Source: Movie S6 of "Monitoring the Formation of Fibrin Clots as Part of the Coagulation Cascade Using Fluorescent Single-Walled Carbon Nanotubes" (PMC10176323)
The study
The authors use near-infrared-fluorescent carbon nanotubes, coated with DPPE–PEG so that they bind fibrinogen, as probes of clotting. Thrombin is the enzyme that converts fibrinogen to fibrin, which can polymerise. The system is cell-free.

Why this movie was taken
It is one of a series in buffer (PBS) with different fibrinogen and thrombin concentrations, used for tracking individual nanotubes. Here a droplet on a microscope slide holds nanotubes (1 mg/L) and 0.2 mg/mL fibrinogen; thrombin is added to a final 0.13 µg/mL, the lowest dose in the series. There is no imposed flow. Single panel, greyscale: nanotube fluorescence (730 nm excitation, emission above 900 nm, 100× objective); fibrin itself is not labelled. Frames are 200 ms apart (150 ms exposure), for about 10 min by the printed clock; many frames in the file are repeats. Thrombin was added a few seconds after the start; the exact moment is not given. Scale bar 10 µm.

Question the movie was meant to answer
How do the nanotubes move before and after this dose of thrombin is added, and does their motion change over time?

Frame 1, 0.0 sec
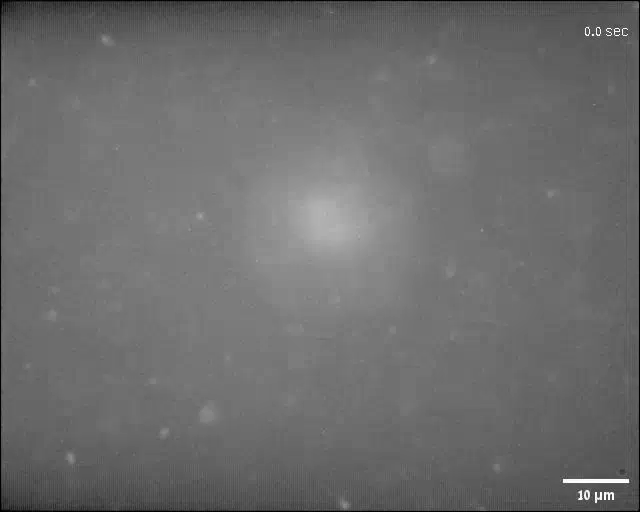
This is the last step of coagulation, rebuilt without cells. Fibrinogen is a rod-like plasma protein about 45 nm long, present here at roughly a tenth of its blood concentration, and it stays soluble until thrombin clips off its fibrinopeptides. That exposes binding "knobs" that fit into pockets on neighbouring molecules, so fibrin monomers assemble into half-staggered protofibrils, which bundle and branch into a gel (PMC7186824, PMC10886591). Thrombin is catalytic, so even a low dose (about 3-4 nM here) can convert many molecules, but lower doses generally clot more slowly.

The DPPE–PEG nanotubes bind fibrinogen and report on this unlabelled protein through their motion. In liquid they should diffuse freely; bound to growing fibrin or trapped in its mesh, they should slow and then jiggle in place.

At clock 0 thrombin has not yet been added, so the fibrinogen should still be soluble. The nanotubes are scattered as separate spots, with no strands or network outlined. Some are compact and others blurred, consistent with nanotubes at different depths, plus some movement during the exposure. The broad central glow sits in the same place in other movies of this series, so it is most likely uneven illumination of out-of-focus nanotubes, not an aggregate. A single frame cannot show mobility; the coming seconds must supply that baseline.

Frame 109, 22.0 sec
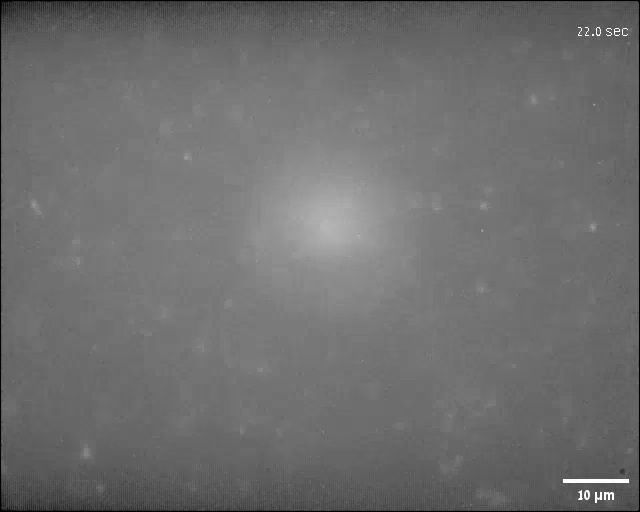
The nanotubes are mobile, so the fluid around them has not gelled. From one second to the next only about a third are found again, typically some 2 µm away, with the rest entering or leaving the thin focal plane. That is what diffusion at roughly 1.5-2.5 µm²/s gives, and there is almost no shared drift (below about 0.3 µm/s), so each nanotube wanders independently.

A few are slower. One bright spot beside the central glow can be followed from 3 to 11 s while it moves only about 5 µm, in steps of about 1 µm; it is probably a small bundle or aggregate. Slow movers therefore exist in soluble fibrinogen and need not mean fibrin. A few pinpoints that never move are probably camera defects, not trapped nanotubes.

Nothing yet marks the arrival of thrombin: neither the brightness of the field nor the motion changes between 0 and 22 s. This is therefore most likely the baseline before the enzyme, although a gentle addition elsewhere in the droplet could go unseen for a while.

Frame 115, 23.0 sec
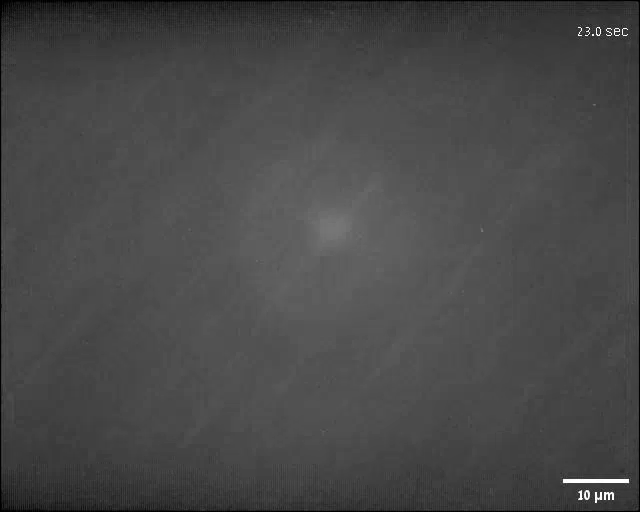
The liquid is now moving in bulk, most likely because thrombin has just been pipetted into the droplet. Within one second the nanotubes stop appearing as spots and leave only faint, roughly parallel diagonal streaks, some apparently 10 µm or longer. A nanotube diffusing through one 150 ms exposure would move about a micrometre or less, so streaks this long imply flow of the order of 100 µm/s. A knock to the stage could also smear them, but other movies of the series show an abrupt change at nearly the same clock time, as a planned addition would.

The whole field has also dimmed by about a third, central glow included. Dilution by the added solution, a focus shift as the droplet deforms, or the pipette disturbing the light path could each contribute. Fibrin is an unlikely cause: freshly added enzyme would hardly have acted, and a gel would hold nanotubes rather than let them stream. The fixed pinpoints persist unsmeared, supporting camera defects.

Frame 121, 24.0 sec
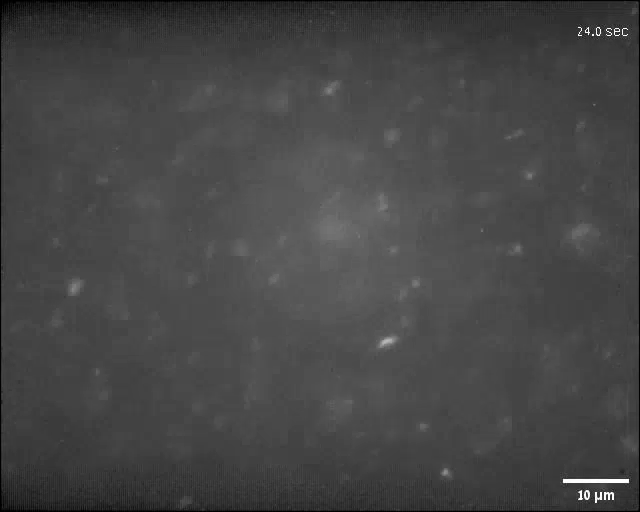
The bulk flow has largely died down within a second, and the nanotubes are again visible as separate spots across the field. Viscosity probably accounts for this: in a thin liquid layer, friction with the glass stops a brief push in a second or less. This slowing should not be read as clotting, because thrombin added about a second ago would have had almost no time to make fibrin, let alone a gel.

Some drift probably remains. The brightest nanotube and a few others are drawn out by 2-3 µm along roughly the earlier streak direction, implying at most about 20 µm/s, although an elongated aggregate could look similar. Other spots are compact or blurred, as expected if speed and focus vary with depth.

The dimming has not reversed now that the flow has eased: the field stays about a third below its earlier level. A lasting drop fits dilution of the nanotube haze, or a new depth of focus, better than flow blur.

The brief stirring probably helped distribute thrombin, since diffusion alone would take an hour or more to carry it a millimetre. Whether it has reached this field evenly cannot be seen.

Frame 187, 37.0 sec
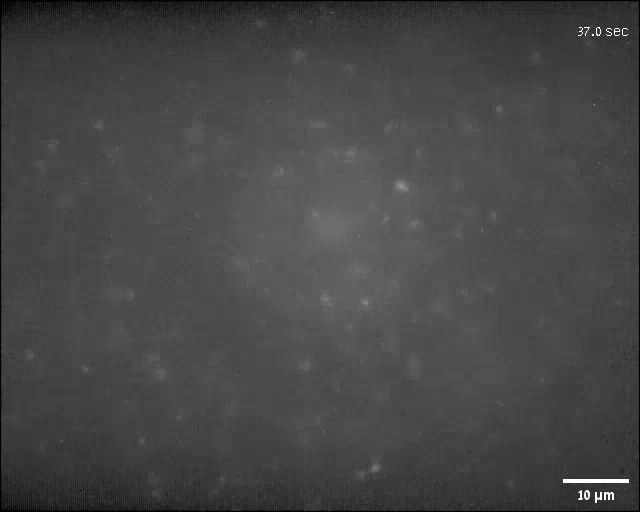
The nanotubes remain mobile about 14 s after the probable thrombin addition, so no clot yet holds them. From one second to the next about a third are found again, a couple of micrometres away once the shared drift is removed, much as before the addition; over 5 s almost none can be matched.

A shared drift is the main trace of the addition. The nanotubes move together at about 3 µm/s from 24 to 30 s, slowing to about 1 µm/s by 37 s, as the stirred droplet comes to rest. More of them also stand out than at baseline, about 70 bright spots per view against 40, while the background stays a third dimmer. A thinner out-of-focus haze or a changed focal depth could explain both.

Fibrinopeptide release may already be under way. With typical rates for this enzyme, roughly a third of fibrinopeptide A could be gone by now if thrombin is well mixed and fully active. The product would probably still be monomers and short oligomers, too small and unconnected to restrain a nanotube, so continued motion does not mean thrombin is idle.

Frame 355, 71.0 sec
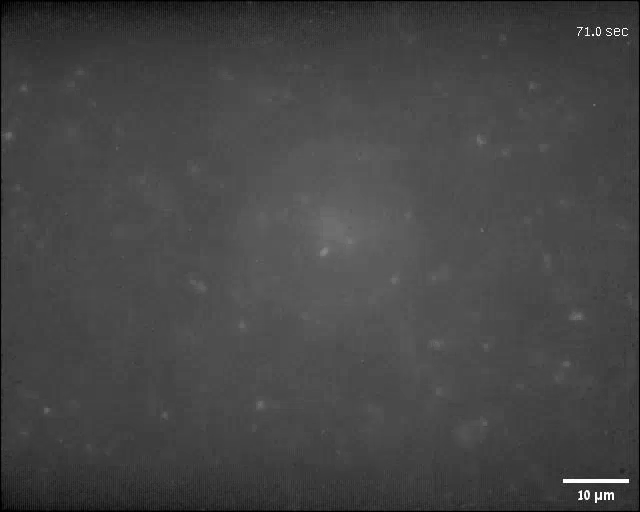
The nanotubes still move freely about 48 s after the probable thrombin addition, so no fibrin mesh is holding them in this focal plane. Over one second they typically shift by about 2 µm once drift is removed, a diffusion of roughly 1.6 µm²/s, similar to the less precise value before thrombin. None stays within a micrometre for 5 s. The spots stay mostly compact and separate, with no growing clusters or alignment to suggest fibres gathering them.

This rules out widespread trapping and also a several-fold slowdown. A shared drift of about 1 µm/s left from the addition persists, so the liquid can still flow past the glass as a whole.

If thrombin is fully active and mixed, it could by now have released most of the fibrinopeptide A, to judge by typical rates. The lag would then lie in assembly: protofibrils must lengthen to about half a micrometre before they bundle readily, then connect across the liquid. Poor mixing or partly inactive thrombin would look the same, because unlabelled protofibrils are invisible here.

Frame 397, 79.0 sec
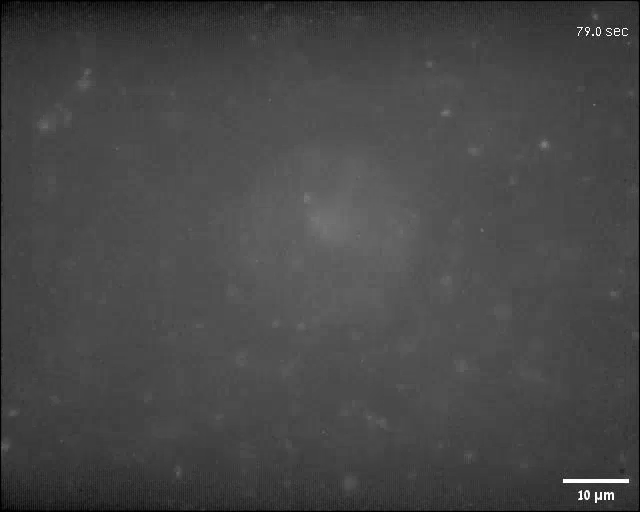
The fluid still behaves as a liquid about 56 s after the probable thrombin addition, with no sign that fibrin has gelled around the nanotubes. Many still leave focus within about 1.3 s, including a bright one at 74 s and another at 78 s, both well to one side of the central glow.

A few can now tentatively be followed. One near the glow stays within a few micrometres from 71 to 74 s. Three near the edge of the field at 78 s probably reappear at 79 s, displaced by roughly 0.5-2 µm, some in opposing directions. That fits independent diffusion better than shared drift, and argues against a stiff fibre linking them.

These steps do not show slowing: free diffusion at about 1 µm²/s gives around 2 µm over such an interval, and slower nanotubes are the easiest to match. Monomers and short protofibrils may be accumulating, but any effect on motion is not yet distinguishable.

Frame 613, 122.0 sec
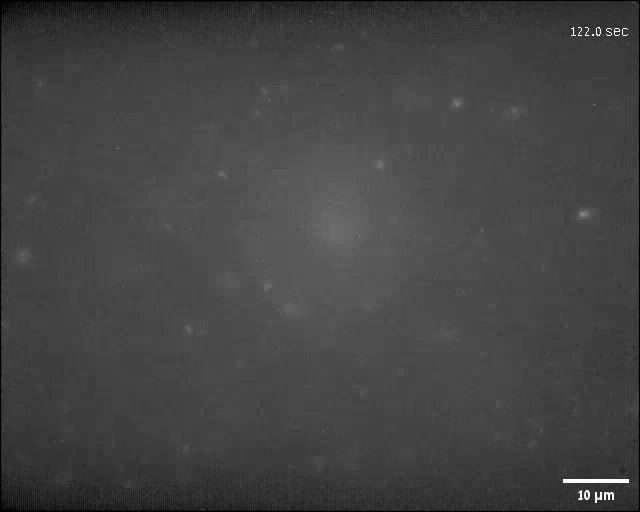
About 99 s after the probable thrombin addition, the nanotubes are still mobile, so most are not anchored to fibrin here. At steps of about 7 s, each view shows largely new bright spots, and none stay in place through several views. There are still no growing clusters or strings of nanotubes.

One pair beside the central glow at 115 s may reappear at 122 s, each displaced by about 2-3 µm in roughly opposite directions. Free diffusion at about 1 µm²/s would typically give 5 µm, but chance or a mismatch could explain so few cases, so this is not yet evidence of slowing.

At the published rates used earlier, most fibrinopeptide A would now be gone, leaving assembly as the likely bottleneck. Calcium normally speeds fibre formation, and if this PBS lacks it, bundling would be slower. Mobility also cannot exclude a sparse mesh: at this low fibrinogen concentration, pores could be a micrometre or wider, letting unattached nanotubes pass through.

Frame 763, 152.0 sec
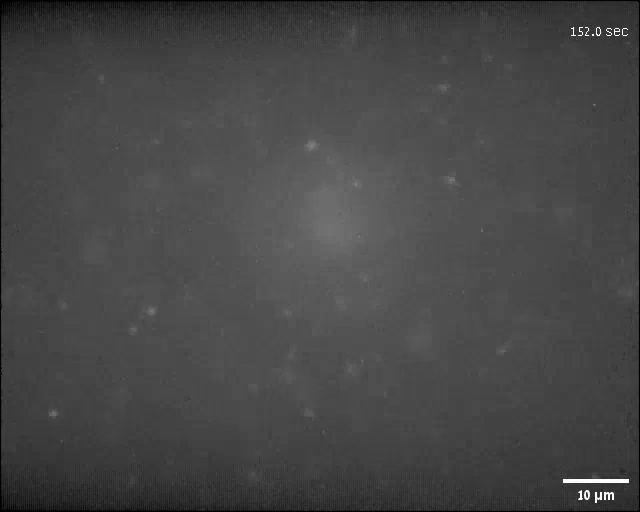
About 129 s after the probable thrombin addition, the nanotubes still wander as if in liquid, and most are not anchored to fibrin. Across views 5 s apart, largely different ones come into focus, including the bright pair just below the central glow at 127 s, gone by 132 s. Over one second the typical step is still about 2 µm, with no common drift left.

One bright nanotube or small aggregate near the edge can be followed for most of 137-150 s. It steps about 1.5 µm each second and ends some 6 µm from where it started, so it diffuses at just under 1 µm²/s, slower than most but never fixed. Bound oligomers could slow it, yet equally slow bright spots were present before thrombin, so a larger size explains it more simply. Two beside the glow that seem to move only 1-1.5 µm in 5 s are weaker evidence, because few nanotubes can be matched reliably over that interval.

Fully active thrombin at this dose often clots fibrinogen within a few minutes, so continued mobility makes low activity, uneven mixing or slow assembly in PBS increasingly worth considering. Loose or local fibrin remains possible.

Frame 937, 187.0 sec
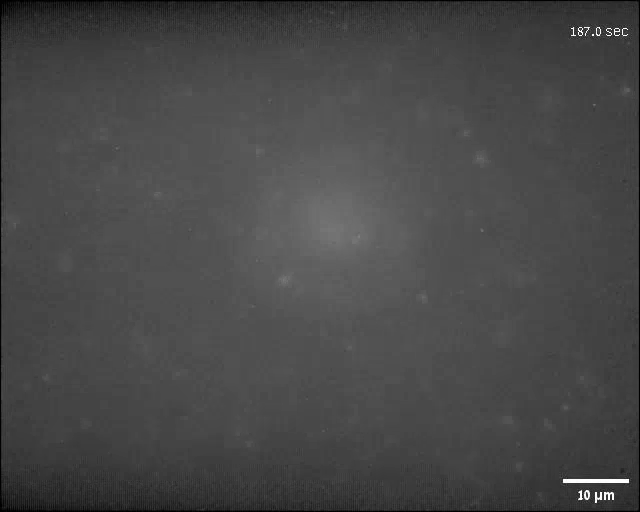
About 164 s after the probable thrombin addition, the liquid around the nanotubes still has not set. At steps of about 6 s the bright ones keep being replaced: two flanking the lower side of the glow at 164 s are gone by 170 s, and the brightest at 176 s is gone by 181 s. No clusters or strings are building up.

One nanotube near the edge may have moved only about 1 µm between 170 and 176 s, but none is there at 181 s, so it was not firmly anchored. A close pair beside the glow may have shifted together by about 4 µm over the same 6 s, through chance, a mismatch or slight local drift.

Continued motion does not show how close the system is to clotting. Scattered protofibrils at this dilution would probably add little drag until they connect, so trapping could still come late and rather suddenly. Equally, too little active thrombin may have reached this field.

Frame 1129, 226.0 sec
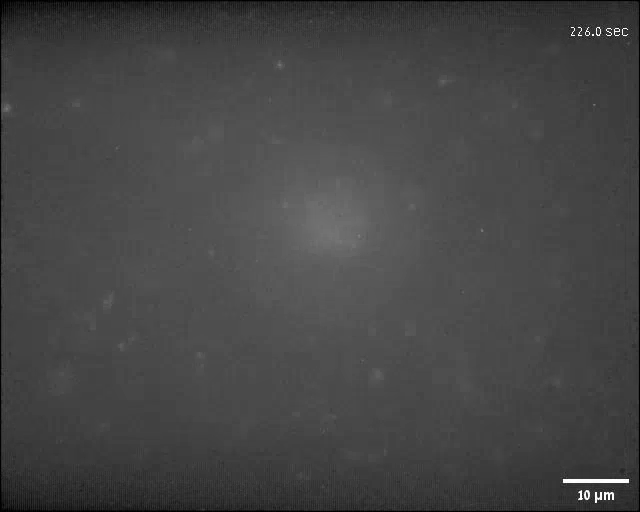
About 203 s after the probable thrombin addition, the nanotubes still move as in liquid, so no fibrin gel holds most of them here. Views 6-7 s apart show mostly new ones: two bright nanotubes flanking the upper side of the glow at 213 s, and a close pair farther out, are gone by 219 s. One below the glow may have moved only about 2 µm between 187 and 194 s, but it is not there at 200 s.

Their short steps limit how much fibrin could be slowing them. Between 187 and 226 s a nanotube typically shifts about 2.4 µm in a second, a diffusion near 2 µm²/s, as fast as in the first minutes. Slowing by half would have been noticeable, so any fibrin present adds little drag to the nanotubes in this plane.

At 226 s, two nearby spots look drawn out by 2-3 µm at different angles. Close neighbours or small aggregates could explain this, and one view is not evidence of a fibre. Any assembly is probably still short or poorly connected, or confined to other depths.

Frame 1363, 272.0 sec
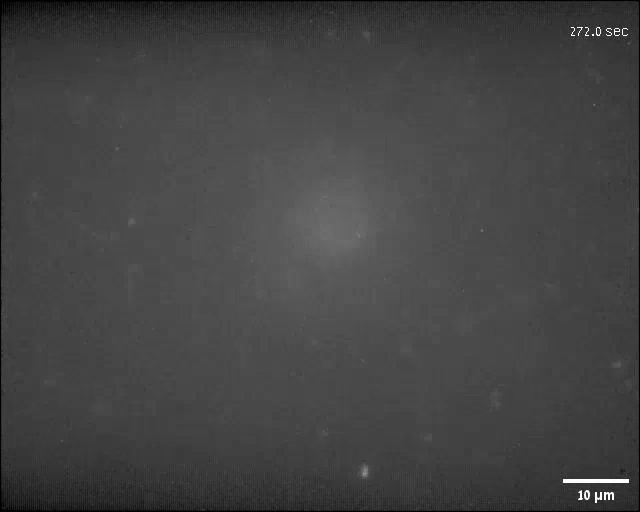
About 249 s after the probable thrombin addition, most nanotubes still move as in liquid, so fibrin has not gelled around them in this plane. Across views 7-8 s apart, the bright ones at 233 s are gone by 241 s, and a pair well to one side of the glow at 249 s is not in the same place at 257 s. The typical one-second step is still about 2 µm.

One very bright aggregate near the edge can be followed almost continuously from about 255 s. It wanders some 8 µm by 265 s, then happens to stay within about 3 µm until 272 s, still stepping 1-2 µm each second and going in and out of focus. Its diffusion, about 0.6 µm²/s, is slower than that of single nanotubes, which its size alone could explain. The apparent halt is therefore ordinary wandering, not attachment to fibrin or glass.

The number of nanotubes in focus has been falling steadily, from about 70 bright spots per view after the addition to about 16 now. Photobleaching, loss to surfaces, a drifting focus or capture at other depths could each cause this, and the movie cannot tell them apart.

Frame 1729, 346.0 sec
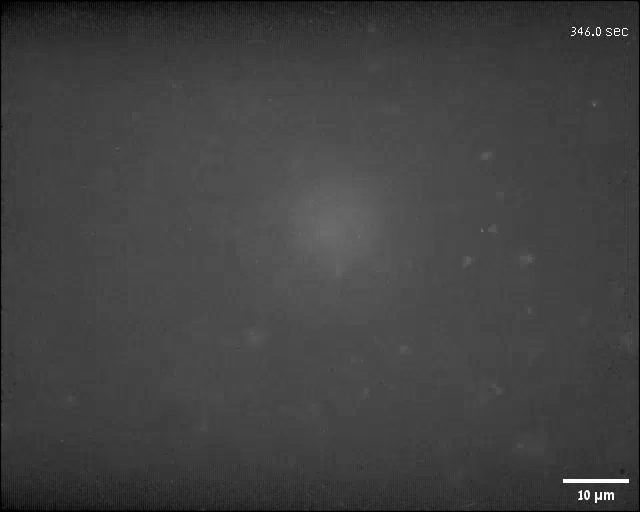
About 323 s after the probable thrombin addition, the nanotubes are still being replaced as in a liquid, so fibrin has not trapped most of them in this plane. The bright aggregate near the edge at 272 s shifts a few micrometres more and probably leaves past the border of the field by 283 s, so it was never anchored.

Others come into view from different depths and go again. A blurred one sharpens within a second at 286 s and is out of focus by 289 s. A bright aggregate out to one side of the glow wanders 1-2 µm per second from 309 s and is lost at 316 s; the bright one in that region at 321 s rises out of a blur only a second earlier, so it is probably another arrival or a return, not one that stayed put.

The typical one-second step is about 2 µm, a diffusion near 1.5 µm²/s, at most slightly below the value of the first minutes. At 346 s several separate nanotubes share one region that was nearly empty a second before. Chance or local drift explains this more simply than a fibre gathering them. Insufficient active thrombin, or fibrin too sparse or poorly connected to hold nanotubes, remain likely explanations.

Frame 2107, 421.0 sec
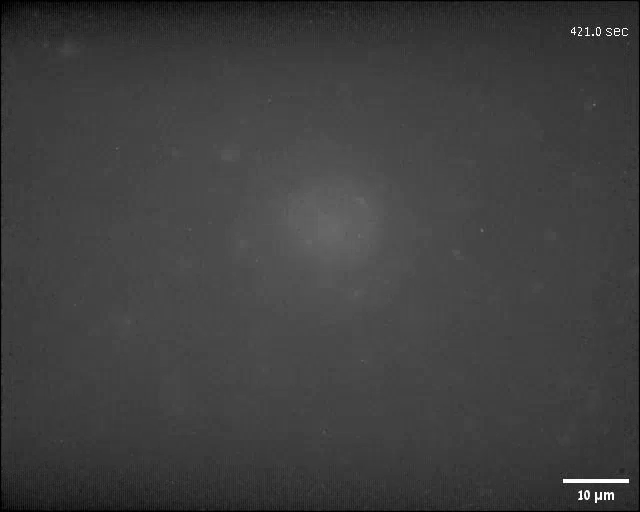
About 398 s after the probable thrombin addition, the fluid here still behaves as a liquid, so most nanotubes are not anchored to fibrin. The group near 346 s has already spread out by the next second, which fits chance and argues against a fibre having gathered them. A bright nanotube or small aggregate at the edge of the field at 358 s is gone by 371 s, and two bright ones to one side of the glow at 409 s are not in place at 421 s.

Second by second, the nanotubes still shift by about 2 µm, a diffusion near 1.4 µm²/s. That is perhaps a quarter below the first minutes, but not for every group of nanotubes, faint or bright, so real slowing is uncertain. As the in-focus number keeps falling, now to about a dozen bright spots per view, a larger share could be slow aggregates. The steady fall itself is not evidence for capture, since photobleaching or a shift of focus would give the same.

If thrombin were fully active and well mixed, cleavage should be nearly complete by now. Too little active enzyme in this field, or fibrin too sparse to hold nanotubes, therefore remain the likelier explanations.

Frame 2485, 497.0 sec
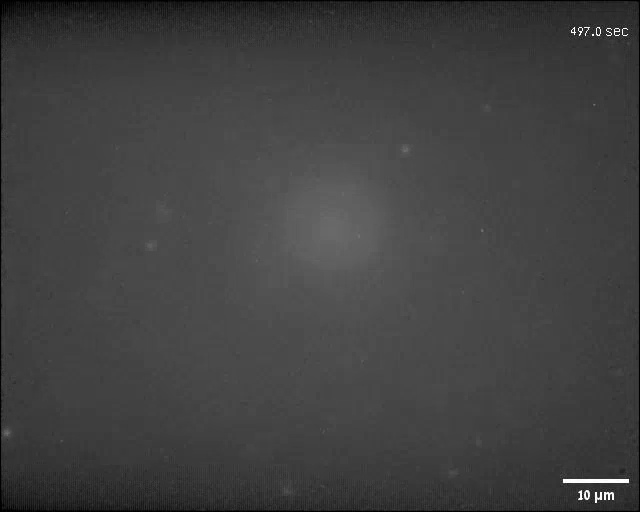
About 474 s after the probable thrombin addition, the nanotubes still turn over as in a liquid, so no fibrin is holding most of them in this plane. A group of three below the glow at 446 s, including a close pair, is visible for only about a second: blurred the second before, it is already down to one faint spot by the next. It was a chance meeting of nanotubes passing through focus, not the start of a clump on a fibre. A bright one near the edge at 472 s is gone by 484 s, and the two compact ones flanking the glow at 497 s are newcomers.

Steps over one second remain about 2 µm, and none stays in place for 5 s. A weak shared drift of roughly half a micrometre per second has appeared, so the liquid can still creep as a whole. Only about seven bright nanotubes per view remain in focus.

Loss of enzyme is another possible reason for the missing clot: at a few nanomolar, thrombin can adsorb to glass or lose activity in dilute buffer. Fibrin too sparse or poorly connected to trap nanotubes remains equally possible.

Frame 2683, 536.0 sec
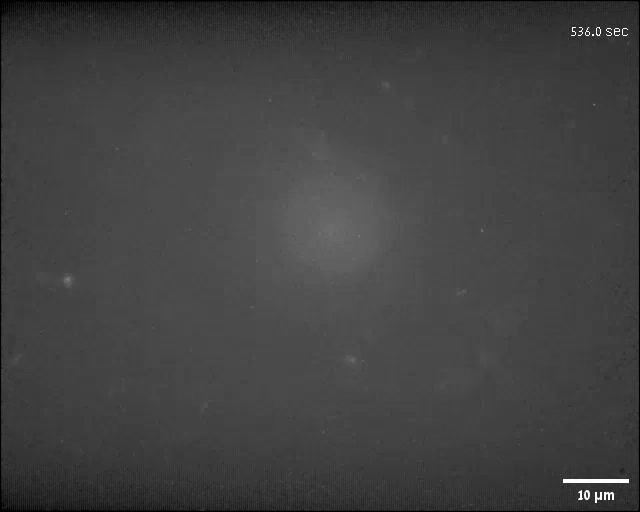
About 513 s after the probable thrombin addition, fibrin still has not set around these nanotubes. Four can be followed for part or all of 497-503 s, second by second: one above and to one side of the glow moves about 4 µm, and three toward the edges about 4-6 µm. They head in differing directions but all gain some distance toward the same side, so independent wandering is probably combined with a slow shared drift. None behaves as if tied to a fibre.

A bright nanotube or small aggregate near the edge can be followed from about 529 s. It drifts in and out of focus, moves some 5 µm by 535 s, and is the brightest spot at 536 s, after a last second in which it hardly moves. Such short pauses have occurred before and ended.

Over the whole interval the one-second steps correspond to roughly 1.2-1.7 µm²/s, so strong slowing is unlikely and only a mild one could be hidden. Any fibrin made is probably too short, sparse or poorly connected to restrain nanotubes here. Low thrombin activity would look the same, and mobility alone cannot separate these.

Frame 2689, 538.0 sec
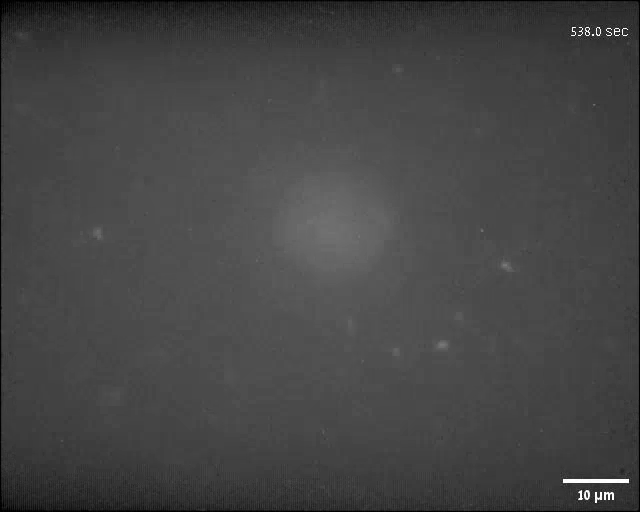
The fluid undergoes a brief flow here, about 513-515 s after the probable thrombin addition, and nothing suggests fibrin resisting it. The brightest nanotube near the edge, almost still over the previous second, travels about 8 µm by 537 s, where it is drawn out by some 3-4 µm, then reappears compact within 1 µm at 538 s. Free diffusion would give roughly 2 µm in a second, and the streak implies about 20 µm/s, so it was carried.

In the same second the whole field brightens by about 5%, glow included, and most nanotubes fade from focus; at 538 s a largely new set appears and the field stays brighter. A lasting step suggests that the droplet, the focus or the stage moved. A knock, a focus correction, evaporation or slight droplet movement could cause this; a new reagent addition cannot be confirmed.

The nanotube's near-stop at 538 s fits friction with the glass and is not evidence of clotting. Turnover across this second says little about diffusion or slowing by fibrin.

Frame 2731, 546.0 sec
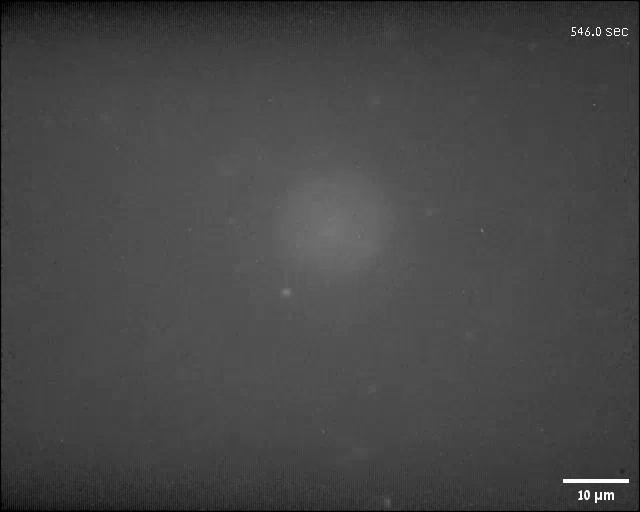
The fluid around the nanotubes drifts as a whole about 515-523 s after the probable thrombin addition, so no fibrin gel is holding them in this plane. Between 538 and 546 s the nanotubes share a drift of about 2 µm/s. One bright nanotube or small aggregate toward the edge shows it best: from 538 s it moves 2 µm, then 1 µm, then about 7 µm between 540 and 542 s and 4-5 µm by 543 s. Its net 14-15 µm in 5 s is more than twice what free diffusion predicts. At 544 s two nanotubes lie close to its last position, so it cannot be followed with confidence further.

Two distant nanotubes, one beside the glow, may shift roughly 5-7 µm in a similar direction between 540 and 542 s, in line with this shared drift. The flow that began at 537 s therefore fades over several seconds, unevenly, as liquid does. Evaporation or slow droplet movement could sustain it.

Few nanotubes are clearly in focus at 546 s, the sharpest a newcomer near the glow. Drift or a focus change could explain the sparse view, so it does not show loss into fibrin.

